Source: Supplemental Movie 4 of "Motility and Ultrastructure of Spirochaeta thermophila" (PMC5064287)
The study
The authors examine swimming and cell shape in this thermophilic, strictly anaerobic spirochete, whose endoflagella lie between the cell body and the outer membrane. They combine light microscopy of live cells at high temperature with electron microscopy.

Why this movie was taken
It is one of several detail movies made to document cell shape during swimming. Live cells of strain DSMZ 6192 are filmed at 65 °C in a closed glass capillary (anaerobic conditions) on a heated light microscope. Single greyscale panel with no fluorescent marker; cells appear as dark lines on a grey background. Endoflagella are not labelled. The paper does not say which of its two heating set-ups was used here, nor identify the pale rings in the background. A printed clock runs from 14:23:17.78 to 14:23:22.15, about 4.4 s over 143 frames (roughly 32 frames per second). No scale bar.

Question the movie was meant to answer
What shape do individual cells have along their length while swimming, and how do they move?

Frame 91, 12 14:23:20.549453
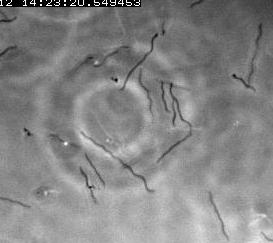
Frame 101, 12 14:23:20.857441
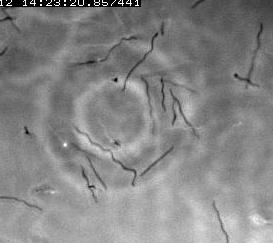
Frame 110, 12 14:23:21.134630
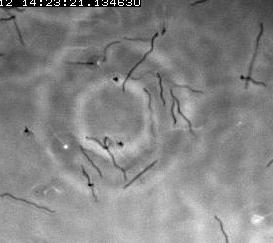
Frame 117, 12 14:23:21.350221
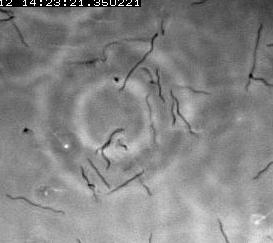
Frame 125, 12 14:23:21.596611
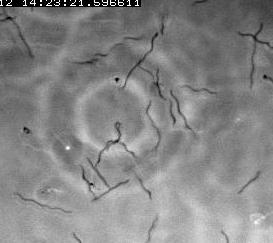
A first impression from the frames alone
A swimming cell buckles, folds into a doubled strand with a terminal loop, then reopens into a straight body within about 1.5 s. Seen: the front stops advancing around frames 91-98 while the rear keeps coming. Stepped bends form (98-106), a small loop appears mid-body (110), and a thick doubled arm with shortened ends follows (114-122). An eye and a terminal loop are visible (122-134), and then a single strand with no lasting fold (138-143). Inference: rear thrust against a stalled front supplies the slack, and torque winds it into a plectoneme-like hairpin, as an overtwisted elastic rod does. This would mean that normal motor torque can drive a supercoiling-type instability in a living spirochete, reversibly. The background mentions no such behaviour. The twist itself is not resolved.

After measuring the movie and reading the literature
A swimming spirochete folds double, then reopens
In about a second and a half, one long swimming heat-loving spirochete stops at its leading end, throws out a loop near its middle, draws both halves together into one thick doubled strand, and then slips open again into a single long cell; whether the two halves truly wind around each other is not settled.

What is missing comes first: no motor, flagellum or twist can be seen here, no stopped-motor control exists, and the full event was followed in one cell only. The shape change is shown; its cause is not.

Spirochetes swim with flagella hidden under the outer membrane, anchored at each end. To swim, the ends must work together. A long cell swims up and left, almost straight and about 90 pixels long, both ends advancing about 1.7 pixels per frame. Around frame 91 the front stops. The rear covers another 27 pixels in 16 frames while the front gains 3, and the body takes up the slack in stepped bends. A small loop appears near the middle at frames 108-110. Both halves slide into it: the front arm shrinks from 27 to 4 pixels and the rear from 44 to 17 by frame 118, and the doubled arm reaches about 41 pixels, nearly half the cell, at 120-121. The summed length is roughly kept and the doubled arm is about 1.8 times as dark as the straight cell in most frames, though not at 110, 113 or 134. One end then lengthens while the other slides up the stem and slips free at 137. Two cells lying together are very unlikely.

Are the strands wound? By eye there are eyelets and a terminal loop that changes orientation. A control test was less kind: openings in the doubled arm were no commoner than in the same cell when single, except at the strictest setting, and that excess comes mainly from frame 122. Winding is possible, not shown. The reader's stalled front also needs correcting: after 107 it is drawn backwards. I favour the two ends driving towards each other, as models of uncoordinated motors allow; an unseen obstacle remains possible.

All movies are crops of one recording. Within it a second cell shows a doubled strand and terminal loop, without its full cycle.

The paper partly reports this: 180-degree bends, ends in contact and near-knots in Movie 5, within 6 frames. Movie 5 contains this cell. Figures 2, 5 and 6 show no folded swimmer or mechanism. The closest mechanism is in gliding cyanobacteria, whose filaments buckle and twist into plectonemes when their ends fall out of step. What is added here is the measured folding and release in one swimming cell. Fast three-dimensional imaging with crossing counts, and a count of stalls that do not fold, would decide the rest.

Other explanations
1. Torque-driven supercoiling (overtwisted body writhes into a plectoneme). For: small loop starts it, arm grows at its base, terminal loop changes orientation, eye at 122. Against: eyelets in the arm do not exceed the single-strand control overall; handedness, twist and crossing number unresolved; the loop could be turned by whole-cell rolling. About 0.25; it may coexist with the best explanation.
2. Passive buckling against an unseen obstacle, no motor change. For: front stops, rear continues. Against: front later moves backwards, no obstacle in focus. About 0.2.
3. Planar hairpin with little or no wrapping. For: control test. Against: eye at 122, stem closed below a round loop at 130-131. About 0.4 as a description of the shape; compatible with the best explanation.
4. Two cells side by side. Against: one strand followed from 72 to 107, summed length roughly conserved, one strand emerges. The nearby dark object opens into a separate short cell. About 0.03.
5. Focus, ring or splice artefact. Against: ring static, no splices, same event in the overview crop. Below 0.02.

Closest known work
Nearest overall: PMC5064287 (opened), the same recording; already reports 180-degree bends, ends in contact and near-knots. What is left as new is the measured sequence in 1 cell: front halt, slide-in of both halves to a fully doubled strand, release by one end slipping out.
Nearest mechanism: PMC12286601 (opened, passages): gliding filamentous cyanobacteria whose ends fall out of step buckle, and loops twist into plectonemes that later resolve; 61 cases of buckling or plectonemes. Same order of events; differs in being multicellular filaments mostly over 400 micrometres, gliding, with twisting reported there and not established here.
PMC7225975 (opened, passages): review; same-direction rotation stops swimming and twists the body; says the freely swimming spirochete body is 'not too flexible to be buckled', which seems at odds with this cell, though a general remark and one cell are weak grounds for a conflict.
PMC11178357 (abstract only): self-buckling of gliding cyanobacteria.
PMC7434897 (abstract only): Leptospira with one end in gel switches more; no folding mentioned.

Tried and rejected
- Split-strand test for crossings with the single strand as control: no general excess, positive mainly at frame 122. My first report set crossings at 0.75; now 0.5.
- Automatic search for folds in Video 1 by moving dark spots: picked debris and clumps and not the known event, so it is no count.
- Using Videos 1-3 and 5 as replicates: rejected, one recording.
- Crossing number, handedness, rotation rate: not possible at this pixel size and 32 fps; loop turning may be aliased.
- Scale in micrometres: no bar or pixel size.
- Frame 124 summed length (64 px) and frames 110, 113, 134 darkness do not fit clean doubling: badly placed points or open loop are likely, not proven.
- Origin of the second doubled cell: crowded at Video 1 frames 112-130; single cell likely, not proven.

